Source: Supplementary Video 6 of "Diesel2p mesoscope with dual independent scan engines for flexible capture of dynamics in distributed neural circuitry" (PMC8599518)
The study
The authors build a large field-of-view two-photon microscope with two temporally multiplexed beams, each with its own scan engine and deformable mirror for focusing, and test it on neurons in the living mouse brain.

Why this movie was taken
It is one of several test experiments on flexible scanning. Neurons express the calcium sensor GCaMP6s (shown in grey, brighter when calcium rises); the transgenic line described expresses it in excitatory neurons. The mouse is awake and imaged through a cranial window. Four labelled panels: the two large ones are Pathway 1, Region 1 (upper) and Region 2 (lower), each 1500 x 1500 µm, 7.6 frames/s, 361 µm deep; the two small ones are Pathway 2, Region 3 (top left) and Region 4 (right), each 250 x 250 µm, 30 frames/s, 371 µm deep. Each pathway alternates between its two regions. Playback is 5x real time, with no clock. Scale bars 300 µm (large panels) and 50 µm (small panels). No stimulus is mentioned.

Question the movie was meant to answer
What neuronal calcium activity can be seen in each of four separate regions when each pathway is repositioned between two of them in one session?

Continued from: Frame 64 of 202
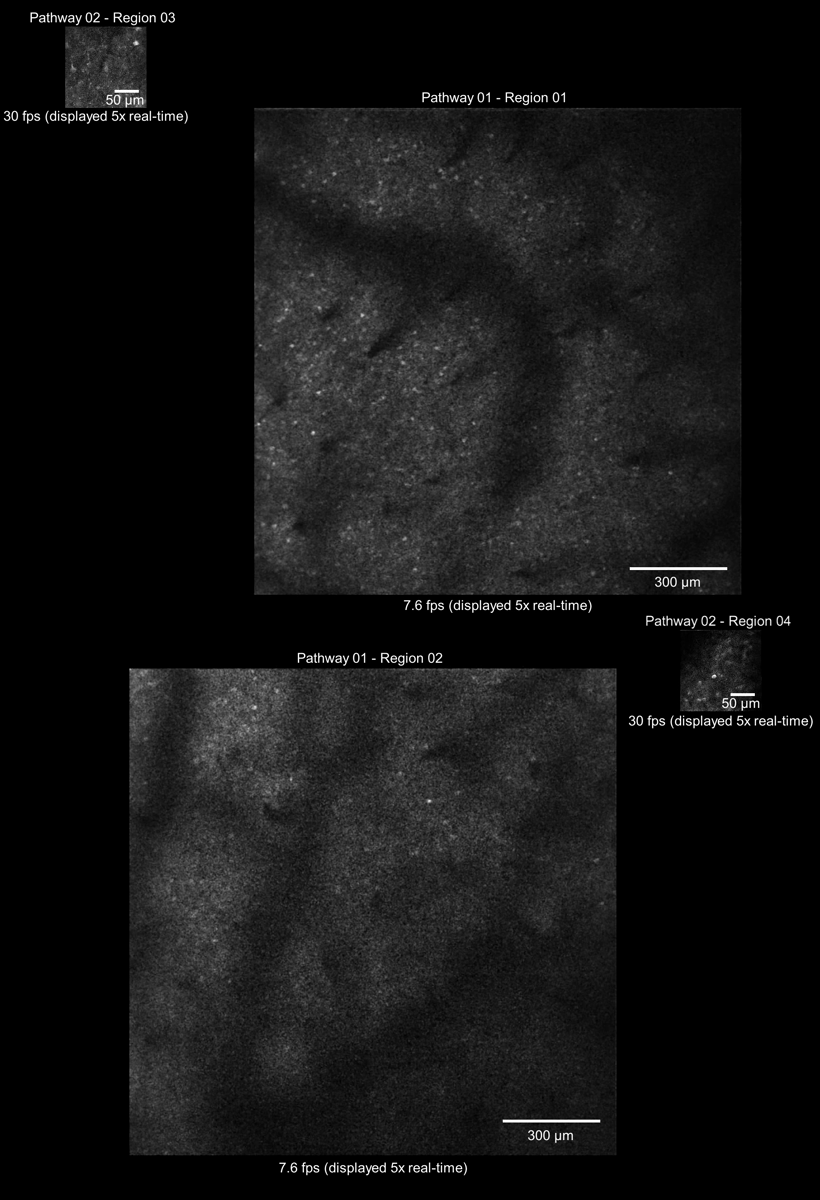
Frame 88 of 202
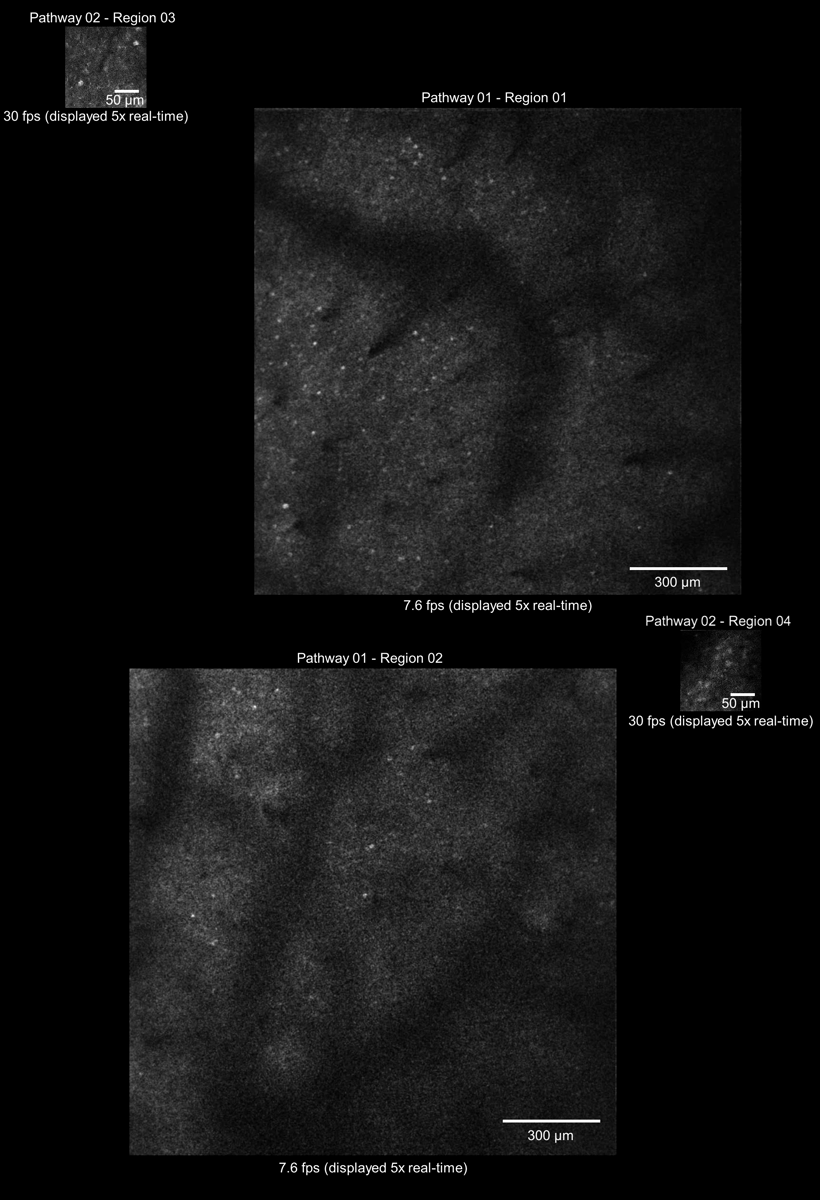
The active set of excitatory neurons is turning over rather than simply going quiet. Low on the left of Region 1, a neuron lights up abruptly midway and stays the field's brightest, probably as a strong burst loads GCaMP6s with calcium. A small cluster above the large vessel also gains signal, while many other somata keep fading. Region 3's lower-left neuron joins later, while its upper-right neighbour is still bright.

Region 2's long-bright neuron falls to a faint spot, while a neuron in the left half and then two below and to the left of the faded cell come up. In Region 4, the bright central neuron drops to its neighbours' level by the end. High resting fluorescence alone now looks unlikely to explain either persistent cell; both probably reduced firing and cleared calcium. The vessel shadows keep their position and contrast, so these single-cell changes are unlikely to come from movement. The scattered recruitment shows no travelling wave.

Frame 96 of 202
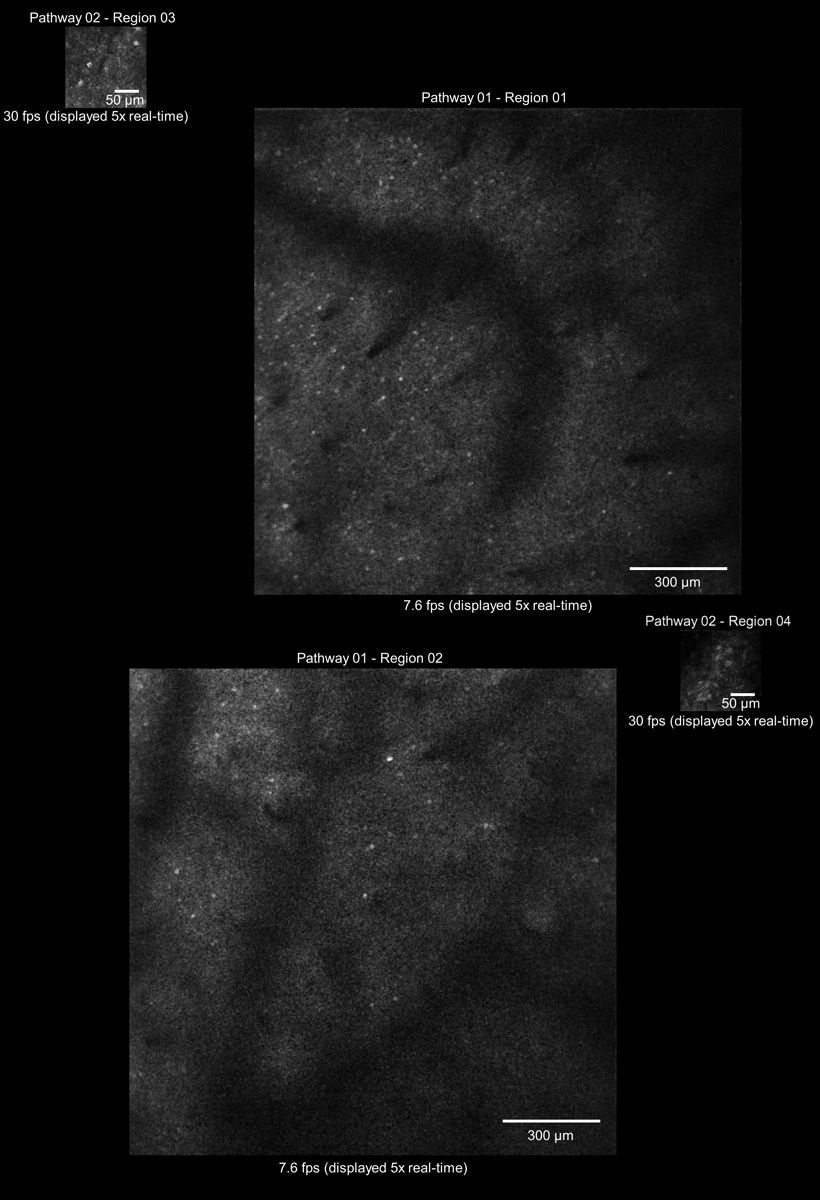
An excitatory neuron in the upper middle of Region 2 has probably just fired a strong burst. It stays faint for most of the interval, then abruptly becomes the field's brightest cell and remains so. The two neurons lower in mid-field keep nearly steady signals and the small vessels do not change, so calcium entry explains this jump better than a focal shift.

Other recruitment came first: a soma just above the small curved vessel rose steeply early on and stayed up, probably its own burst, and another, roughly 350 µm to the right of the new bright cell, gained signal more weakly and gradually.

In Region 3, a neuron above the lower-left cell lights up and now stands out, while the lower-left cell holds and the long-active upper-right cell weakens slightly, so its extended firing may be ending. In Region 1, the low-left neuron remains bright but less intense, and several somata between it and the large vessel gain signal. Region 4 stays comparatively quiet. These separate time courses again suggest sparse, changing sets of active cells.

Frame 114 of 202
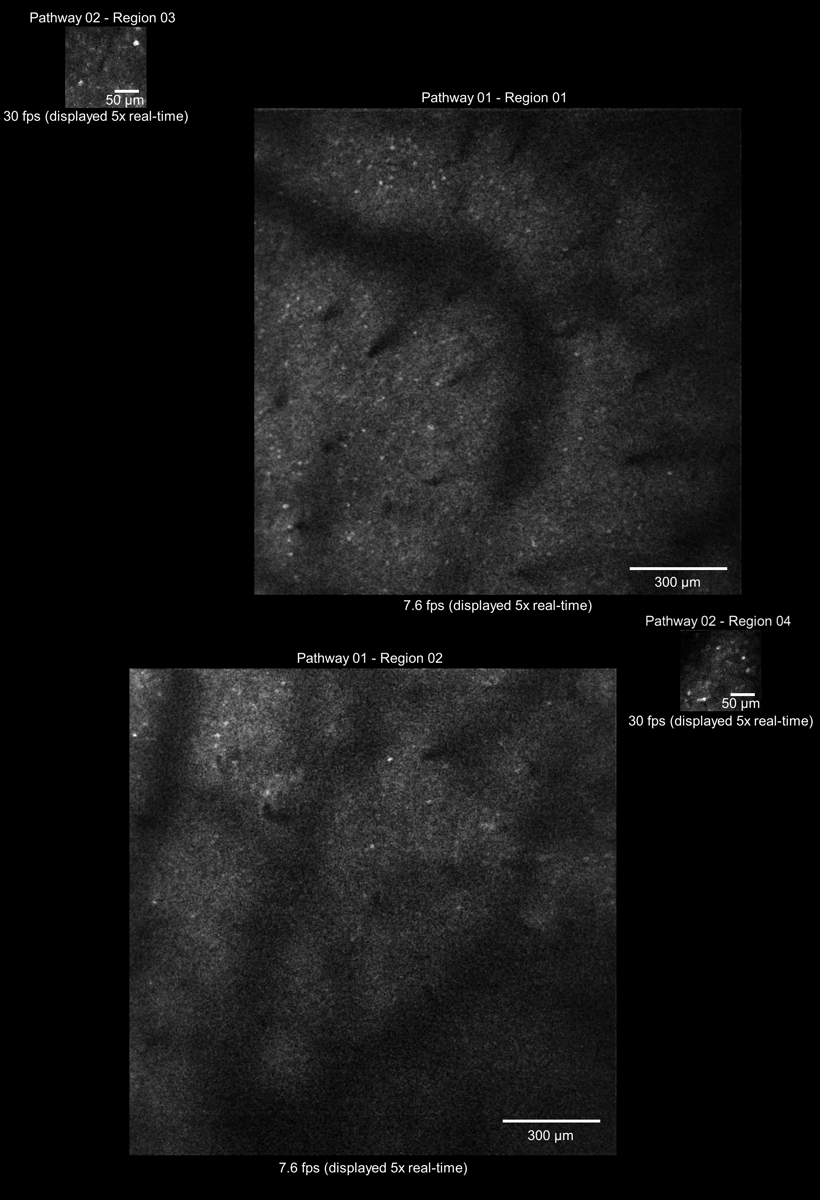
Excitatory neurons in the two small regions are probably starting new bursts of firing. Region 3's upper-right cell stays at a low level for most of the interval, then flares late and stays bright, so a lull followed by new calcium entry fits. The cell above the lower-left one fades steadily, while the lower-left cell itself dips and partly recovers. In Region 4, somata along the lower edge and then others near the right edge brighten in the second half, ending its quiet spell. Shared input could recruit them, although a focal shift could add to the weaker gains. The alternating scan prevents precise alignment of the two regions.

Region 2's recently flared neuron fades but remains visible, consistent with calcium clearing after its burst. Several left-half and mid-field somata also dim, while a far-left cell brightens strongly and a small upper-left group emerges. In Region 1, several somata left of the large vessel fade as a similar number brighten, while the cluster above it and some low-left cells remain active. Simultaneous gains and losses of this kind fit a changing set of firing neurons.

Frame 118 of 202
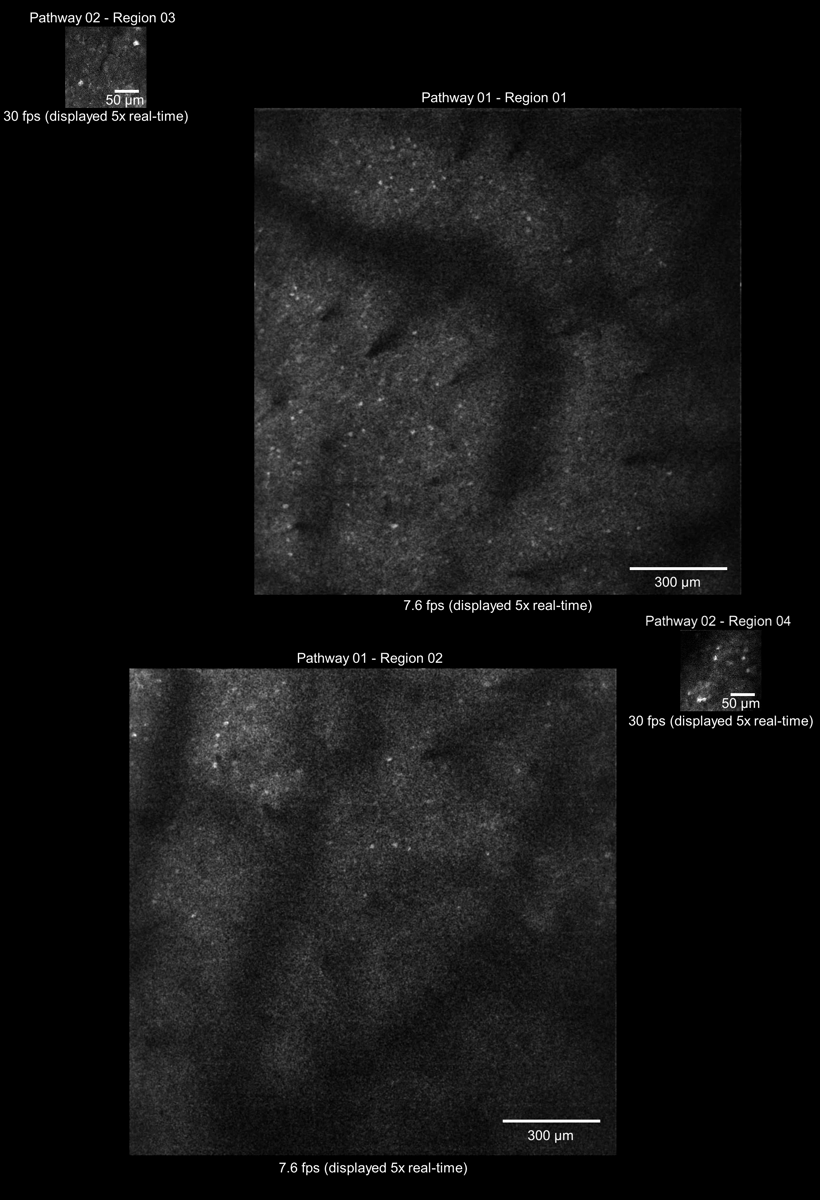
A neuron low in Region 1 is probably starting a burst: it is faint at first, brightens by mid-interval and keeps climbing as GCaMP6s loads with calcium. Another, nearly 400 µm away, rises alongside it. About 340 µm from the first, the low-left cell that flared earlier dims slightly, so these neurons are again following different time courses.

In Region 2, the recently flared neuron fades step by step without rebounding, which supports calcium clearance after its burst. The lowest cell of the small upper-left group brightens early and stays up, while a soma above the small curved vessel weakens. Faint mid-field somata are also emerging, too weakly to identify firing with confidence.

Region 3's upper-right neuron stays bright, consistent with continued firing or slow sensor decay after its flare. In Region 4, the lower-edge cells remain active and an upper-centre soma flares, so the recruitment seen earlier is extending to new cells.

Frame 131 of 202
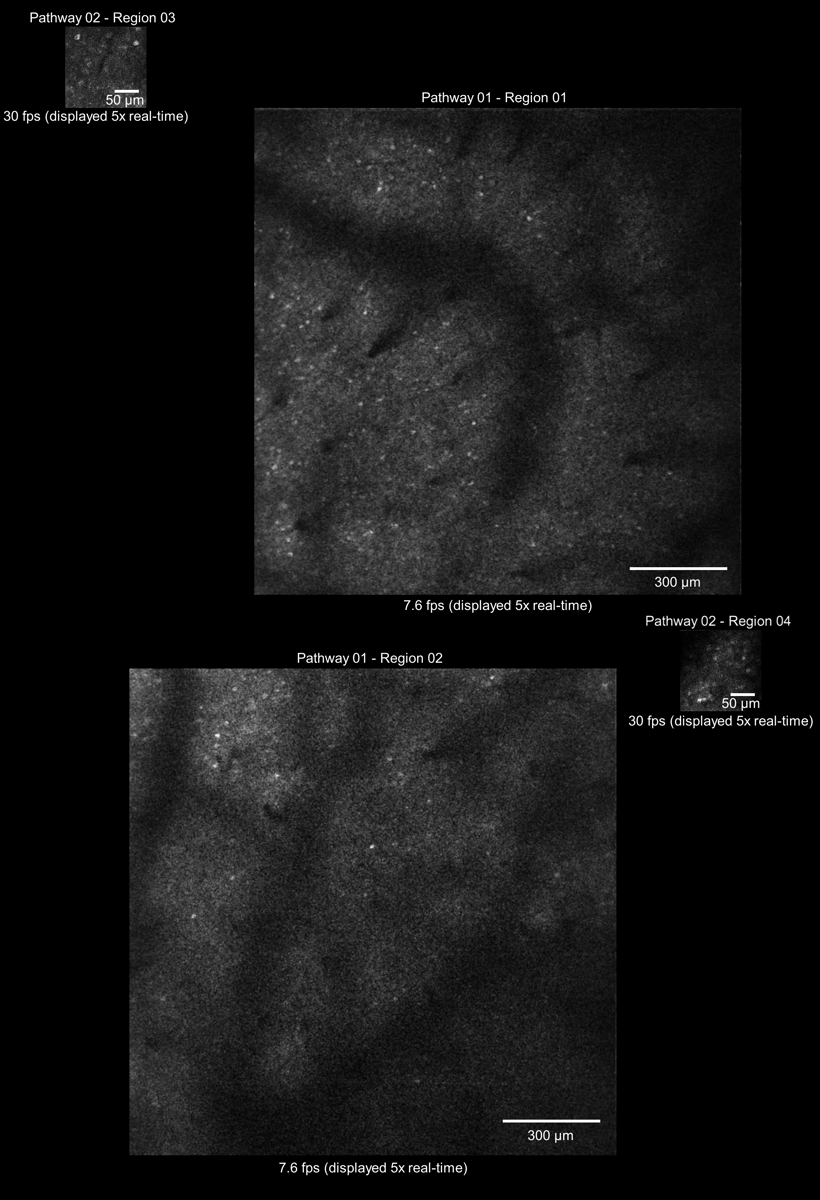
Neurons in three regions have probably begun bursts within about a second of each other. Above Region 1's large vessel a soma flares first, early in the interval, and stays bright. In Region 2, one soma just above the small curved vessel and another near the upper edge, roughly 700 µm apart, then light up near mid-interval; both peak and lose a little by the end. In Region 3, a new cell near the upper left edge flares at about the same time, along with a weaker one at the top of the vessel-like gap. Such timing may be shared input, or chance among many cells, and the alternating scan limits how closely it can be compared across regions.

The far-left cell in Region 2 keeps fading, as do two lower mid-field somata, yet their neighbour on the left brightens further, probably with renewed firing. In the upper-left group, one soma strengthens late.

Region 3's upper-right cell loses much of its signal while the newcomer passes its peak but stays visible, and the lower-left cell fades. Region 4's upper cells and haze dim and its lower-edge cells decline more slowly, so its recruitment is partly subsiding. Region 1's low neuron also fades after its burst.

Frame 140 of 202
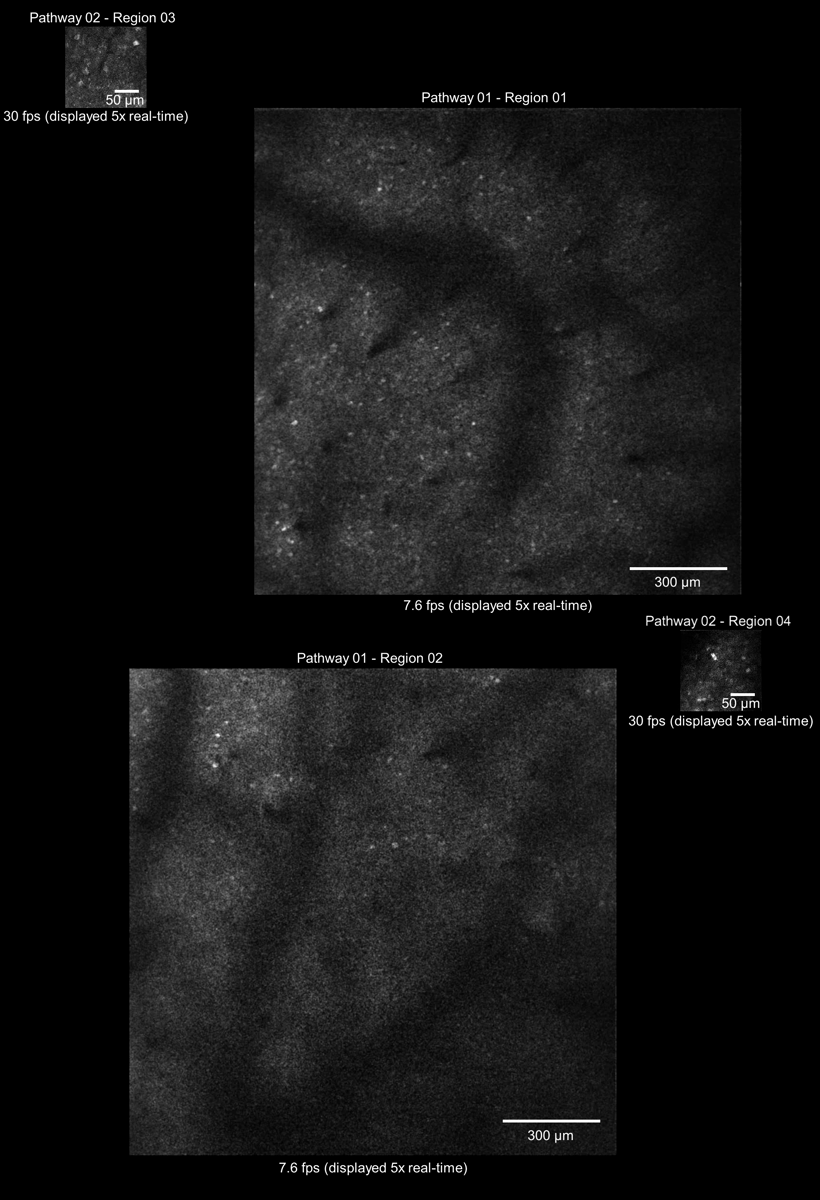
Strong firing has probably begun in a few neurons as others wind down. In Region 4, a closely spaced bright pair of somata in the upper centre emerges early, is intense by mid-interval and stays so, while the lower-edge cells lose some of their signal. These opposite changes favour new calcium entry above and clearance below over a change in light.

In Region 1, a left-side neuron brightens by mid-interval and holds, and a low-left neuron climbs steadily; both are probably firing bursts. A third, about 550 µm from the first and left of the large vessel, was already bright and stays so. The haze rises slightly and then falls by the end, in step with Region 2, so that dimming could come from shared neurite activity or from the beam path the two regions share.

In Region 2, a neuron near the upper edge flares about 15 µm from the one that burst there before, which dims, so two adjacent cells fire in turn. The bright mid-field neuron fades as a neighbour about 75 µm away gains signal, the upper-left pair persists, and the left-half somata fade. Region 3's upper-right neuron recovers modestly as the upper-left newcomer weakens, so its last dimming was another lull between bouts of firing.

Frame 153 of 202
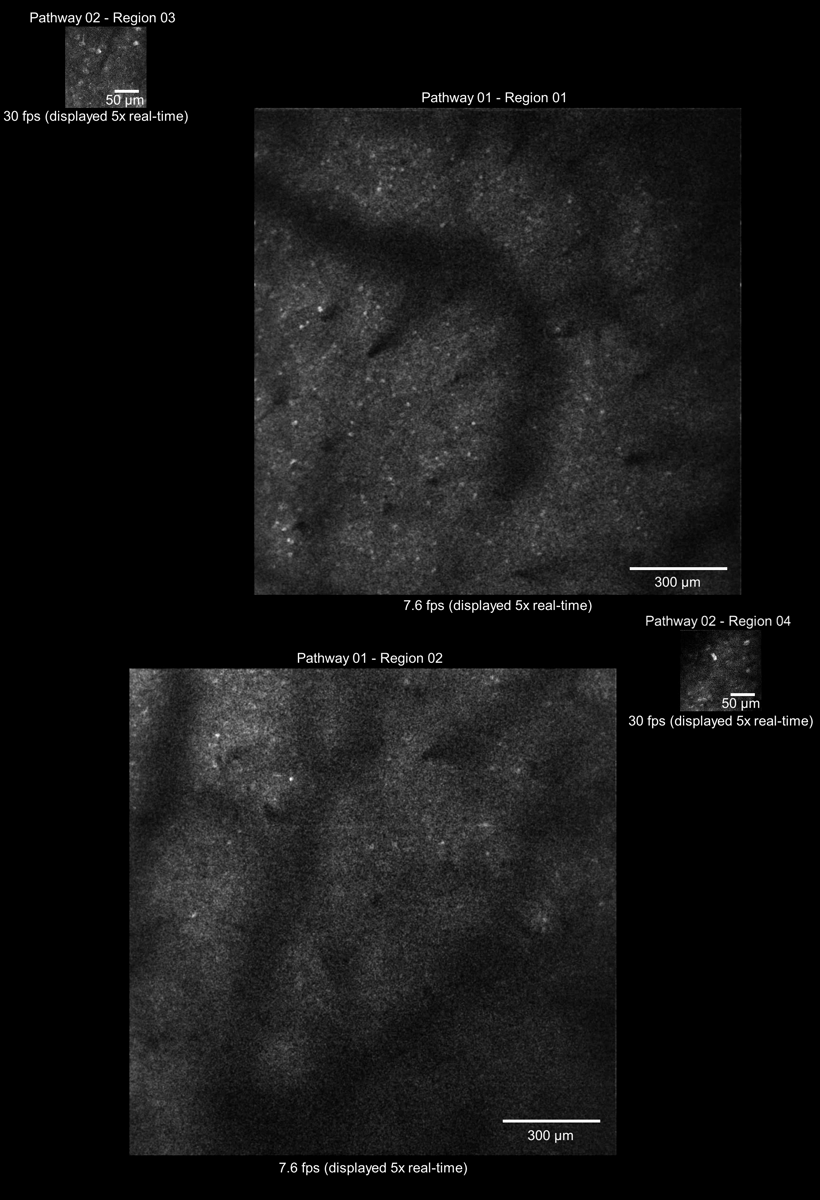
Neighbouring excitatory neurons are still handing activity over locally. In Region 2, a soma just above the small curved vessel brightens early and stays bright. A left-half neuron about 500 µm away appears near mid-interval, strengthens quickly and is already weakening at the end. Both have probably fired bursts, with the first cell spiking longer. Meanwhile the lower cell of the upper-left pair fades but its partner holds, as expected if calcium is clearing in only one.

In Region 3, the upper-right neuron dims further, to near its level at the start of the movie, while a soma on the left side of the vessel-like gap lights up. It lies about 60 µm from the cell at the gap's lower end that burst early in the movie, so this is a different neuron joining in.

Region 4's upper-centre pair persists, fading slowly, as many surrounding somata dim, so firing there is probably sustained. At the very end a soma near the upper right edge begins to brighten. In Region 1, the two recently active neurons lose signal, consistent with finished bursts, but another near the left edge remains bright.

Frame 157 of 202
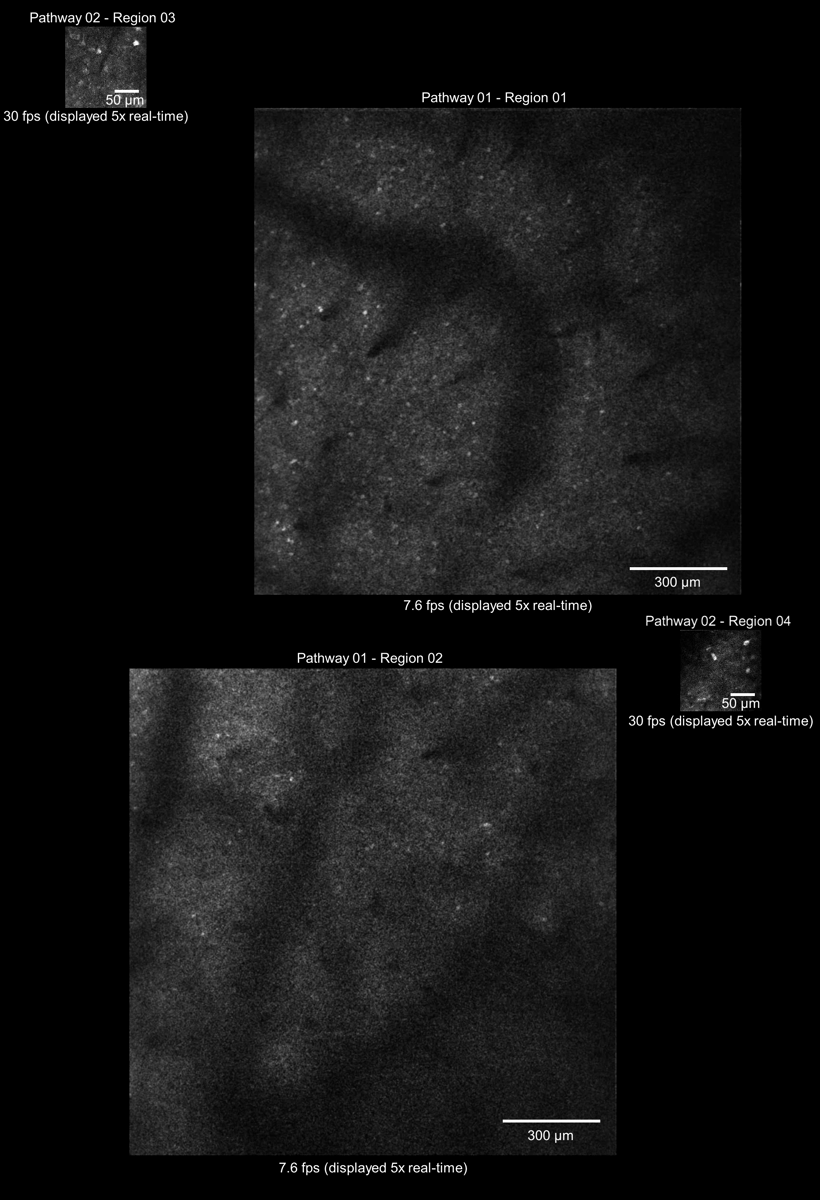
Region 3's upper-right excitatory neuron is probably firing again. It brightens early in this interval and becomes intense, while the soma on the left side of the vessel-like gap stays bright. This is another lull followed by renewed calcium entry, so the upper-right cell appears to fire in repeated bouts rather than one continuous discharge. In Region 4, the upper-centre signal declines slightly as a soma near the upper right edge brightens strongly; opposite changes in one field favour a shift in which cells are firing over a change in light.

In Region 2, the soma above the small curved vessel and the remaining cell of the upper-left pair both lose part of their signal but stay among the field's brightest, probably as calcium begins to clear after their bursts. A soma far to the right gains signal and becomes about as bright, so it may be starting its own burst. In Region 1, few individual somata change and the low-left cells persist. The haze of Regions 1 and 2 dims together by several percent, which could reflect less neurite activity or a change in their shared beam path.

